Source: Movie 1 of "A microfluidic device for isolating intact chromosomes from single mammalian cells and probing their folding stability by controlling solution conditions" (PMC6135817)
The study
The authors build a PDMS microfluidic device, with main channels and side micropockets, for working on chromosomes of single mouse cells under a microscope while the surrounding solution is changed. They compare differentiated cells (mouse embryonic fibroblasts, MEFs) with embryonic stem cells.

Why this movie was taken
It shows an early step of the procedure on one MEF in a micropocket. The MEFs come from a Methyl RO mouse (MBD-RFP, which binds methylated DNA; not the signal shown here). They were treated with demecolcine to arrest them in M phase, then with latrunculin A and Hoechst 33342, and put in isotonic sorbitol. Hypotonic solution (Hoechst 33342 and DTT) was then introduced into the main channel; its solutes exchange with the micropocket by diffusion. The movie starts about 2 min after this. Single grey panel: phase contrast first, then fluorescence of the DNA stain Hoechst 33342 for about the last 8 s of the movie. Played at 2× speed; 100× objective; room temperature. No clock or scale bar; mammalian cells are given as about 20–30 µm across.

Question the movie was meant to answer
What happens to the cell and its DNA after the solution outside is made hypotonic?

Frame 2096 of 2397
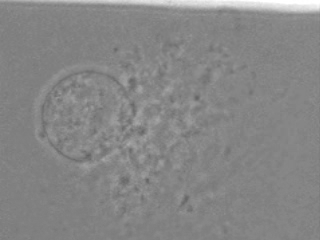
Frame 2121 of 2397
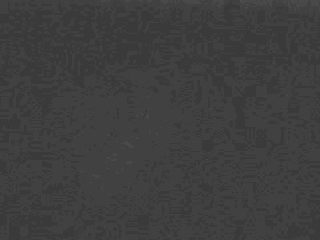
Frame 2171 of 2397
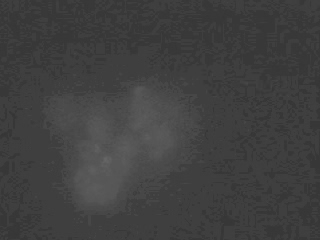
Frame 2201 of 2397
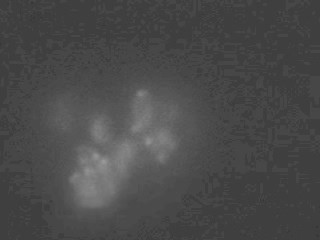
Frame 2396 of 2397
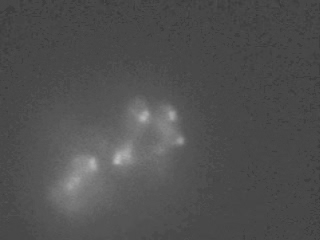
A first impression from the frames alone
DNA bodies look far too large for single mouse mitotic chromosomes. At frames 2201-2259 the elongated body is roughly 0.4-0.5 of the ghost's width long and about 0.2 wide. With the stated 20-30 µm cell size that is about 9-13 µm by 4-6 µm, whereas condensed mouse chromosomes are normally only a few µm long and about 1 µm wide. The body may be a packed group of chromosomes, or chromosomes swollen by salt loss. A third possibility is that the cell slipped out of arrest and holds smooth, rounded micronuclei. Its round shape does not prove M phase, because a detached, latrunculin-treated interphase cell would also be round. Defocus inflates the sizes, but smooth rounded outlines with one or a few foci persist when the image is sharpest.

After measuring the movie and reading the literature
Large DNA bodies are probably salt-swollen mouse chromosomes
In the one burst mouse cell filmed, the DNA bodies really are 3-6 micrometres wide, about as large as the chromosomes the paper pictures in salt-free solution, so they are probably swollen chromosomes, singly or in small groups, although nothing in the movie proves swelling or rules out rebuilt nuclei.

What cannot be tested comes first. There is no DNA image of this cell before bursting, no salt added back, no mitotic or lamina stain and no calibrated z-stack. So swelling and cell-cycle state are both inferred, in one cell.

The size itself is real. Movie 1 has no scale bar, but Movie 3 can be matched to its own scaled still, giving about 0.257 µm per pixel, which makes the Movie 1 cell 21-24 µm across. The elongated body is then about 11.6 µm long and 5.7-6.3 µm wide through its upper part. Its small neighbour is 2.6-3.3 µm wide and 6.7 µm long.

I looked for the first reader's refuting result, bodies resolving into normal rods. It was not found. Narrow widths I first measured in the later focal plane ran through bright spots; away from the spots, 3 of 3 bodies remain 4.1-5.4 µm wide. Focus still matters, because objects at different depths overlap as the focus sweeps. Deconvolution suggested V-shaped chromosomes, but it also drew false rims on solid test ovals, so I set that aside.

DNA content is a weak guide. The elongated body holds 3.8-6.5% of the Hoechst signal and the small one 1.7-3.3%, but display settings could shift these to 1.2-8.7% and 0.5-4.8%. A mouse chromosome is roughly 1-3.6% of a diploid set, so each is one to several chromosomes. Only 1 of 5 bodies has one strong spot; the elongated body has one at each end, as two chromosomes might. The lower-left mass is surely a group.

Why favour swollen chromosomes? Fig 3a shows a MEF chromosome in salt-free solution about 7.7 by 4.4 µm. In ES cells, bodies are broad without salt (Movie 3) and slim rods in 100 mM KCl (Movie 4), one cell each. Enlargement at low ionic strength is long known (PMC3335069; PMC5133622 for calcium). Against this, the text reports salt-free swelling only for ES chromosomes and calls MEF ones intact.

I put swollen chromosomes, single or grouped, at about 70%, unswollen groups at 14%, micronuclei or a lobed nucleus at 12% and blur alone at 4%. The micronucleus idea is therefore not excluded, only less likely, mainly because the authors chose M-phase cells and show one with scattered chromosomes. A known kind of effect; interest is low.

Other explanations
1. Groups of unswollen chromosomes (about 14%). For: the lower-left mass has 5 strong spots and about 15-22% of the DNA; paper says many remain attached and shows lumped MEF chromosomes without latrunculin, Fig S2; the elongated body has two end spots. Against: the small body, with about 2-3% of the DNA and one strong spot, is still 2.6-3.3 x 6.7 µm, though the lower end of that width equals the KCl rods, so for this body the case against is weak.
2. Slippage with micronuclei or a lobed interphase nucleus (about 12%). For: rounded outlines; bodies stay 4-5 µm wide in the other plane; mouse chromocentres also give several bright spots per body; 4 h demecolcine plus 30 min; no mitotic marker. Against: the authors' example MEF from the same protocol shows scattered chromosomes before bursting (Fig 3a top, one cell), and they select M-phase cells; irregular, lobed outlines with no clear rim in raw frames.
3. Blur alone (about 4%). Real contribution (2297-2345 clearly defocused), but at best focus spots are far narrower than the bodies (9-12 px against 16-25 px).

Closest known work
Nearest opened: PMC3335069 (passages). It states that conventionally isolated chromosomes and chromosomes in situ undergo a large increase in volume at low ionic strength, and shows that size depends on crowding agent. Same: expansion of mitotic chromosomes when the surrounding ions/crowding are lost. Differs: CHO cells, bulk preparation, calibrated 3-D.
PMC6135817 (source, opened): scaled still of similar bodies; salt-free swelling stated for ES only.
PMC5133622 (passages opened): isolated HeLa chromosomes expand without Ca2+ and compact when it is added.
PMC8933507 and PMC6274067: abstracts only; nuclear swelling, and mitotic slippage.
Left as new: at most that MEF chromosomes are already bulky shortly after bursting, before Triton; one cell, cause untested.

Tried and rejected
Withdrawn after checks in a check: (a) 'bodies sharpen to 2.5-3.3 µm in other planes' - those cuts ran through bright spots; (b) 'V/horseshoe with one apical spot' - deconvolution rims appear on solid test ovals and only 1 of 5 bodies has one strong spot; (c) '1-2 chromosomes of DNA per body' as a firm result - range 1.2-8.7% for the elongated body under plausible display settings. Also: Otsu segmentation merged everything; the first long-axis FWHM of 59-62 px ran into the next body, replaced by about 45 px; several bead fits failed; the two Movie 3 cuts of 23-25 px in a check were on the same body. Searches on microfluidics, tweezers and hypotonic treatment gave nothing closer.

